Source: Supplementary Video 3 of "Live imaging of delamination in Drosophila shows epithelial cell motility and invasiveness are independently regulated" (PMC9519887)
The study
Border cells arise from the follicle-cell layer that surrounds the germline cells (oocyte and nurse cells) of an egg chamber. The authors film dissected egg chambers in culture and compare genotypes to ask which cell properties are needed for these cells to leave the layer (delaminate).

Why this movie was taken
It shows a mutant for slbo, which encodes a C/EBP transcription factor acting downstream of JAK/STAT signalling (probably slbo1310 homozygotes), around the developmental period when wild-type border cells delaminate, judged by oocyte length. Border cells carry GFP driven by slbo-gal4; nuclei appear as dark, GFP-free areas. Top panel: GFP in green with a magenta channel, most likely the dye FM4-64 added to the medium. Bottom panel: GFP alone in grey. Anterior is left. Confocal, 63x objective, one frame every 2 min, clock from 0 to 60 min. No scale bar; whether frames are single slices or projections is not stated.

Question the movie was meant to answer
How do slbo-mutant border cells behave during this period, in cell position, group shape, extensions and attachment to the layer?

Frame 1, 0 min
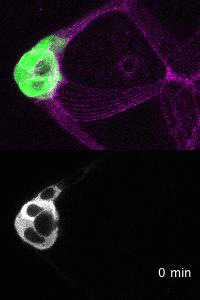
Border cells arise at the anterior tip of the egg chamber, where a pair of polar cells secretes the JAK/STAT ligand Unpaired and instructs their follicle-cell neighbours (PMC4938652). In wild type, STAT switches on slbo, whose C/EBP product supports a gene programme that includes raised E-cadherin. Typically four to eight border cells then surround the polar cells, extend a protrusion between the nurse cells, detach from the epithelium and migrate to the oocyte, where they help form the micropyle. This movie asks which of these steps fail without slbo function. The slbo-gal4 reporter still marks the cells, so border-cell identity is at least partly specified.

At the start, the labelled cells are a compact, rounded group at the anterior tip, still continuous with the thin follicle layer on both sides. One cell with a clear GFP-free nucleus tapers into that layer, and faint GFP continues along it. The side facing the large nurse cell has no forward extension beyond one blunt point in the merged view, about a tenth of the group's length, near the nurse-cell boundary. The largest GFP-free area, inside the group, could be a nucleus or unlabelled polar cells. The group is therefore assembled but not delaminated; one frame cannot show whether it is blocked or merely early.

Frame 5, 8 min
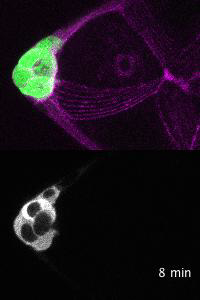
The border cells stay attached in the follicle layer over these 8 minutes and make no net advance between the nurse cells. Their slight displacement is shared by the neighbouring nurse-cell nucleus, so it is tissue drift rather than migration. The tapered cell still links the group to the epithelium.

The border-cell surface is not inert. Beside the nurse cell, the rear-side cell margin shifts between a blunt bulge, a flatter edge and, now, a tiny point, but none of these grows into a lasting protrusion. Cortical actin activity probably continues without being stabilised into a forward extension, although movement through the focal plane could also produce such small changes. Eight minutes is too short to call this a block.

The large GFP-poor area repeatedly interrupts the labelled rim beside the nurse cell in the GFP-only view. A nucleus would be enclosed by its own labelled cytoplasm, so this is more likely a weakly labelled cell, perhaps a polar cell, reaching the surface. The merged view apparently gathers a greater depth, so labelled cells above or below cover much of it there.

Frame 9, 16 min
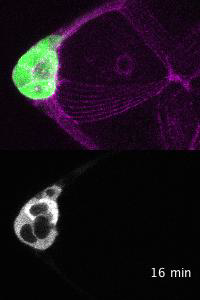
The border cells remain in the follicle layer, and no labelled process enters the nearby boundary between nurse cells, the likely route inward. Dye-marked contacts between the cells persist, and the tapered cell still joins the group to the epithelium.

The surface facing the nurse cell deforms and recovers instead of advancing: it is convex at 10 min, notched at 12 min, rounded again at 14 min and nearly smooth now. This could reflect weak actomyosin contractility or the nurse cell pushing back. Nuclear outlines and the nurse-cell nucleus also change between frames, so focal shifts probably contribute. Either way, no forward extension is maintained.

The notch lies where the GFP-poor cell reaches the surface, strengthening the case that it is a polar cell. The tiny point at 8 min may therefore have been the edge of a labelled cell flanking it, rather than an attempted protrusion. Sixteen minutes without progress suggests impaired delamination, but does not yet exclude delay.

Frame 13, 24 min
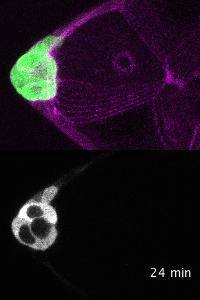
The border cells remain in the epithelium, but the group is rounding up where it meets the tapered cell. The nearly straight outline there at 16 min becomes a crease by 20 min and is deeper now, with dye-marked membrane filling it. Greater cortical tension or cell-cell cohesion could produce this. It is not detachment: the tapered cell still bridges to the follicle layer. That cell's nucleus also fades from view, so a focal shift may exaggerate the crease.

The presumed polar cell keeps reaching the nurse-cell interface through a narrow gap between labelled neighbours, widest at 18–20 min and nearly covered now. This is probably its narrow apical neck, since follicle cells face the germline apically; the flanking cells may be shifting over it, or the neck may be leaving focus.

No labelled process enters the nurse-cell boundary, and the small displacement away from the oocyte is shared by the nurse-cell nucleus. The cells can thus change shape without turning it into inward movement.

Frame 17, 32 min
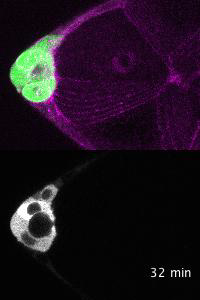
The border cells lose the rounded outline of the previous interval and settle back into a wedge moulded to the anterior tip. Their nurse-cell face is most convex at 26 min, then flattens and recedes slightly through 30–32 min, again without sending a labelled process between the nurse cells. Relaxed cortical tension or pressure from the nurse cell could flatten it.

The crease beside the tapered cell becomes shallower as that cell's nucleus returns to view, so it was reversible, and the tapered cell remains joined to the follicle layer. On the group's outer side, away from the germline, a small dye-filled notch appears from 28 min between the cell at the anterior tip and a rounded cell on the flank opposite the tapered cell. The flank cell may be rounding up against its neighbour, a change within the group rather than forward movement.

The presumed polar cell looks larger and rounder, but another cell's nucleus shrinks from view, so a changed optical section is likelier than growth. Its neck opens at 28–30 min and is almost covered again now, arguing against neighbours progressively sealing it. At half an hour, the border cells are deformable but still epithelial.

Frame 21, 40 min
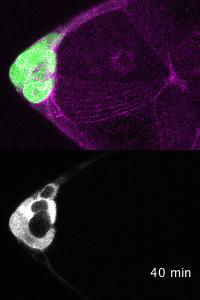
The border cells keep their epithelial position through 40 min, still wedged into the anterior tip with no labelled process between the nurse cells. The tapered cell remains joined to the follicle layer, and faint GFP continues into that layer on both sides of the group.

Within the group, the cells adjust against each other. The outer notch between the anterior-tip cell and the flank cell opposite the tapered cell is deeper by 36–40 min, so the flank cell stands out as a rounder unit in the merged view. Elsewhere the arrangement holds: the brightest border cell, set off from its dimmer neighbour by a sharp step in GFP, still curves around the presumed polar cell to the nurse-cell face. Adhesion probably keeps the group together while individual cells round and deform.

The polar cell's neck opens at 36 min between slightly bulging neighbours, narrows, then reopens by 40 min as the face flattens. The bulges are thus transient and do not become protrusions. One border-cell nucleus enlarges at 34 min and almost disappears by 40 min, while the rim between another nucleus and the polar cell blurs. Cells moving within the group or a shifting focal plane could both do this; neither cell loss nor fusion is needed.

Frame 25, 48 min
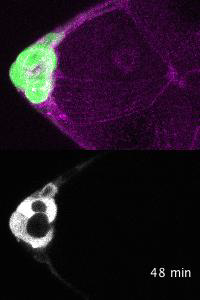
The border cells still do not delaminate at 48 min. The tapered cell ties the group to the follicle layer, and no labelled process enters the nurse-cell boundary. On the opposite flank, a faintly GFP-positive cell body comes into view, continuous with the thin epithelium, so the group has epithelial neighbours on both sides.

The brightest border cell ends rounder and bulges slightly beside the nurse cell, while the flank across the polar cell's neck sits further back, leaving a notch between them. Local cortical contraction or nurse-cell pressure could cause this, but the bulge is blunt and appears mainly in the last frame, so it is not yet a protrusion. The neck nearly closes at 42 min and is open again from 44 min, repeating its earlier fluctuation.

The far flank changes too. It is dimmer than the anterior-tip cell through 46 min, then at least equally bright at 48 min, so a brighter border cell is probably entering this plane. Either that cell slides within the group or the section tilts, as the newly visible epithelial cell beside it suggests. A thin rim again separates the polar cell from the neighbouring nucleus, arguing against fusion. Retention in the epithelium looks increasingly sustained, although a longer delay remains possible.

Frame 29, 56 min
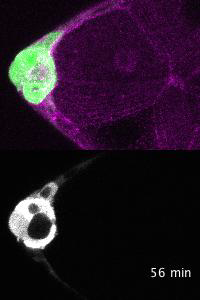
The border cells remain in the epithelium as the hour nears its end, and the bulge I flagged at 48 min proves transient. The brightest cell has pulled back by 50 min, just as its neighbour across the polar cell's neck pushes out bluntly. By 52 min the two flanks are nearly level, and by 56 min they form one gently convex face. This exchange suggests local contraction or nurse-cell pressure redistributing cell volume within a cohesive group. Without a stable leading protrusion, such changes produce no net advance.

The neighbour that pushes out is now plainly a separate, bright border cell. It wraps the far side of the presumed polar cell and meets the dimmer anterior-tip cell at a sharp border where no border was evident before 48 min. It has therefore come into this plane, by sliding within the group or by a tilt of the section. The tapered cell's nucleus disappears and returns while the cell stays joined to the follicle layer, so focus does still shift. The polar cell becomes less round and its neck narrows.

Specification and assembly thus persist without delamination in this egg chamber. Weak protrusive drive, abnormal adhesion or both could explain this; the movie cannot separate them or exclude departure after the recording.

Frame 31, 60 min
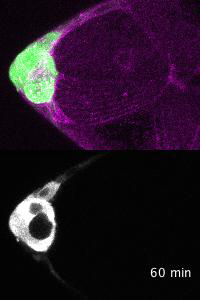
The border cells end the hour still embedded in the follicle layer: the tapered cell stays attached, and faint GFP continues into the epithelium on both sides. The group's rounded outline settles back into a wedge by 60 min, another reversible change of shape without inward movement.

At 58 min, a blunt bump on one flank accompanies a partly open polar-cell neck. By 60 min a thin labelled rim covers the neck, leaving a tiny point near what looks like a faint contact between nurse cells. That could be a brief attempt at extension, but it appears only as recording ends and resembles earlier fluctuations. The sharp GFP step between border cells also softens while nuclear profiles change, so focus probably still shifts.

Across the hour, these slbo-mutant cells assemble, deform and shift against each other but neither sustain a forward protrusion nor detach. In the study's wild-type movie, a protrusion between the nurse cells is present from the first frame and recurs through the hour, whereas the group separates only after about 90–100 min. The missing protrusion is therefore the clearer defect; an hour without detachment could still be delay. Slbo targets probably help convert cortical activity into delamination, through protrusion, adhesion remodelling or both.

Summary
Border cells are recruited at the anterior tip when polar cells activate JAK/STAT in neighbouring follicle cells; in wild type, slbo then helps them extend between nurse cells, detach and migrate. Here the slbo-gal4-positive cells assemble around a GFP-poor cell, probably a polar cell, but stay in the follicle layer for the whole hour. The tapered cell joins them to the epithelium from 0 to 60 min.

The group is not inert. Its nurse-cell face notches at 12 min and recovers by 16 min. The group rounds up by 24 min and settles back into a wedge by 32 min. From 28 min an outer notch sets a rounded flank cell apart from the cell at the anterior tip, and from 48 min a bright cell occupies that flank in the GFP-only view, so cells probably shift within the group. One flank bulges at 48 min and withdraws by 50 min as its neighbour pushes out. Blunt points, about a tenth of the group's length, appear near the nurse-cell boundary at 0, 50 and 60 min. Cortical contractility, nurse-cell pressure and focal shifts could all contribute. The group shifts slightly away from the oocyte, as the nurse-cell nucleus does, but never inward.

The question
The movie answers clearly for this egg chamber and hour, but only partly for slbo mutants generally. The cells remain at the anterior tip (0, 32, 60 min), as a cohesive group alternating between rounded and wedge-shaped (24, 32, 60 min). They sustain no forward protrusion: the bulge at 48 min is transient, and the point at 60 min cannot be followed. The merged view, which apparently gathers more depth than the GFP-only view, shows none either. Attachment persists through the tapered cell, with faint GFP continuing into the layer on both sides (48, 60 min).

The study's wild-type movie shows a protrusion from its first frame, but detachment only after about 90–100 min. Lack of protrusion is therefore the stronger defect here; lack of detachment within an hour could be delay. In the study's movie of slbo mutants given E-cadherin, a forward extension forms within 10 min and recurs to 60 min, yet the group stays attached. Low E-cadherin may thus limit protrusion, while detachment needs something more. Each comparison is one movie.

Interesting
1. The presumed polar cell repeatedly reaches the nurse cell through a narrow neck that opens and closes (for example 28–32 and 42–44 min). It may retain an apical contact that helps anchor the group. Confidence is low: focus shifts, and the gap is largely covered by labelled cells in the merged view. Test: polar-cell and apical markers in fast z-stacks, with neck ablation.

2. GFP differs sharply between adjacent border cells and extends faintly into flanking cells (40, 48 min), and a bright cell replaces a dimmer profile on one flank from 48 min. The uneven expression is fairly certain and could reflect graded STAT signalling or Gal4 variability. The replacement is either movement within the group or a tilted section. Test: a STAT reporter and Eya staining with GFP, and tracking of labelled nuclei in full z-stacks, in mutant and control.

3. Group GFP looks brighter at 60 min than at 0 min, including in the tapered cell, and part of it saturates. Meanwhile the dye signal rises about 2.5-fold inside the nurse cell as contacts lose contrast, as expected if the dye is taken up. Continued reporter expression would argue against general decline in culture. Confidence is low to moderate, since focus or display could contribute. Test: volumetric GFP measurement against a constitutive fluorophore.

